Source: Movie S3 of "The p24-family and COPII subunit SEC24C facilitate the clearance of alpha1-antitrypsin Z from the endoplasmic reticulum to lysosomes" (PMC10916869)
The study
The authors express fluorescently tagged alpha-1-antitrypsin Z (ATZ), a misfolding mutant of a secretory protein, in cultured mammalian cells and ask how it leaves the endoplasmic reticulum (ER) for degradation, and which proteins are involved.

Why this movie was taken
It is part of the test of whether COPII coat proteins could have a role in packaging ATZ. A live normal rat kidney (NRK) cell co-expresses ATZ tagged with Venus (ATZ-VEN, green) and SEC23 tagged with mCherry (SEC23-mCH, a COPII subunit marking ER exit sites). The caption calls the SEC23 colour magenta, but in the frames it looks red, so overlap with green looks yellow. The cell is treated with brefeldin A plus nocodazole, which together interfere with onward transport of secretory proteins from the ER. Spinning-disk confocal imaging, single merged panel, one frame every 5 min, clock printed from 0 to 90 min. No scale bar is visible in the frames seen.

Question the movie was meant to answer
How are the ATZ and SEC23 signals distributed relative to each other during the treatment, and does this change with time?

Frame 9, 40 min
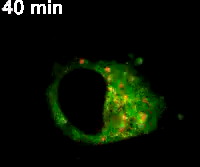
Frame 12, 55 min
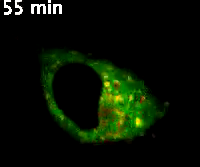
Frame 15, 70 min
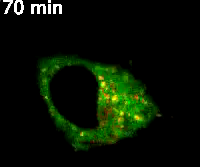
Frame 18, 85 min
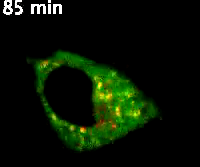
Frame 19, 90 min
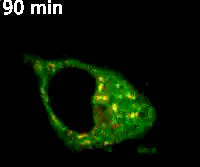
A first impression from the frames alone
Coat first, cargo second, then coat declines while ATZ stays: a possible loading sequence at one site. Seen: SEC23 forms a strong broad focus at 35 min. ATZ and SEC23 peak side by side at 40 min, are patchily mixed at 45 min and form one compact focus at 50-55 min. According to the notes, local ATZ then stays above twice the cell's typical level while SEC23 at this site falls by about a quarter between 70 and 85 min, without a fall across the cell. Known: COPII normally gathers cargo as it assembles and exchanges within seconds to minutes. Inference: the coat may mark or organise a site that slowly traps ATZ over 10-15 min and later keeps ATZ with less coat. That would suit a long-lived holding compartment better than ordinary vesicle budding. Axial drift or two neighbouring structures merging could give the same order.

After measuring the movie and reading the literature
Coat spots meet an already bright ATZ patch
At one place in one drug-treated cell, spots of a vesicle-coat protein and a neighbouring patch already rich in the misfolded cargo come to coincide and later break up, so the apparent 'coat first, cargo second, coat leaves' order is not a demonstrated loading sequence.

The tests that would settle this, fast volumetric tracking of many sites and an inert lumen marker, cannot be run on these movies. The test that could be run, order at other sites, did not support the claim. Everything below concerns one focus in one cell.

The focus is real. SEC23 is strong at 35 min, lies beside ATZ at 40 min and coincides with it at 50-60 min. Channels are registered within a pixel, yet here the peaks are 4-5 pixels apart at 35-40 min and 1.4 apart at 50 min. Half-rise is 30 min for SEC23 and 40 min for ATZ.

'Coat first, cargo second' does not follow. The ATZ patch beside the SEC23 spot already ranks first to third of 20-30 ATZ peaks in every frame from 20 to 40 min, and few random cytoplasm windows match it. The two signals then come to coincide, even after local drift is subtracted. Against a pure meeting of structures, integrated ATZ excess about doubles between 35 and 50 min, so ATZ is also gathered or comes into focus. An offset of this size is ordinary at other SEC23 spots.

Figure 2A appears to show the same cell, mirrored and without movie compression. At 45 min the focus is about three SEC23 puncta with ATZ on the inner side. At 85 min separate puncta stand beside diffuse ATZ, and the movie also shows break-up.

The late coat loss is real in the numbers but unremarkable. Between 70 and 85 min SEC23 falls 19-31% while ATZ holds and whole-cell SEC23 is nearly flat; SEC23 partly recovers at 90 min, and 36% of 36 comparisons elsewhere show as large a relative fall.

Among 20 sites in movie S4, SEC23 leads in 5, ATZ in 7, and 8 are tied. This is a weak negative: a small set of seven tracks leaned to SEC23 first, and synthetic spots scatter widely one by one.

The source reports the growing overlap in 31 cells (Fig 2B) and fixed BFA+Noc cells in which ATZ, SEC23 and SEC24C peak together (Fig 3A-B), without single-site timing. Cargo beside COPII is an established arrangement. I judge this an ordinary coincidence and break-up of neighbouring exit-site material. Movement, redistribution and axial drift remain untested, and a coat-outliving holding compartment is not excluded.

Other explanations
1. Axial drift or cell-shape change bringing a pre-existing structure into focus: about 20%. For: the cell changes shape; both signals fall together after 50 min. Against: Perfect Focus was used; it does not simply explain the lateral offset closing. Not testable in the movie.
2. Ordered loading at one site (coat, ATZ 10-15 min later, coat loss): about 15%. For: 10 min half-rise lag; integrated ATZ rises after SEC23; late SEC23 falls while ATZ holds at 70-85 min. Against: ATZ patch already present; several puncta in the figure; no consistent order among other sites; late change within the null.
3. Codec smear or noise giving the look of one fused body: about 10% as sole cause. For: blocky texture; the figure resolves sub-puncta. Against: the figure also shows the SEC23 cluster with ATZ beside it.
4. mCherry bleaching: does not explain 70-85 min, when whole-cell SEC23 is nearly flat.

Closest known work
Nearest, opened: PMC10916869 (source). Same: growing ATZ-SEC23 overlap under BFA+Noc, 31 cells. Different: no single-site order.
PMC7390636 (passages opened): cargo concentrates at Sec24D/Sec31A sites and leaves within seconds in uncoated carriers, COPII stays. Here cargo stays; different cargo, no BFA+Noc.
PMC9585722 (review, passages opened): reports Weigel 2021 and Shomron 2021, cargo-filled tubules with COPII only at the neck, so cargo beside coat is a known arrangement.
PMC10055522 (preprint, passages opened): Sec23 assembly rate sets export pace; no ATZ.
PMC8054201 (Shomron 2021, cited by the source for the trap): tried, not in the open collection. PMC6517409, PMC10709328: search abstracts only.
Left as new: only the description of one unreported coincidence-and-break-up event.

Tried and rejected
Automatic tracks: only 6 (S3) and 7 (S4) lasted 8 frames. S3 peak order 1 SEC23 first, 2 same, 3 ATZ first. S4 5 / 2 / 0, which favours SEC23 first and counts against my reading; the 20-site half-rise test gave 5 / 8 / 7.
Half-rise in S3, 14 sites including the focus: 5 / 3 / 6. One of the other 13 also had a 10 min SEC23 lead.
Synthetic control: true lags 0 and 10 min gave medians 0 and 15 min over 12 spots each, with single spots from -45 to +50 min. The group median works; one site's lag is not decisive.
S4 late fall: 17 of 20 sites lost more SEC23 than ATZ, in favour of the first reader; with other seeds and background it was 7-10 of 15. S3: 8 of 14, then 6-11 of 15. Not claimed.
A check returned nothing and was redone.

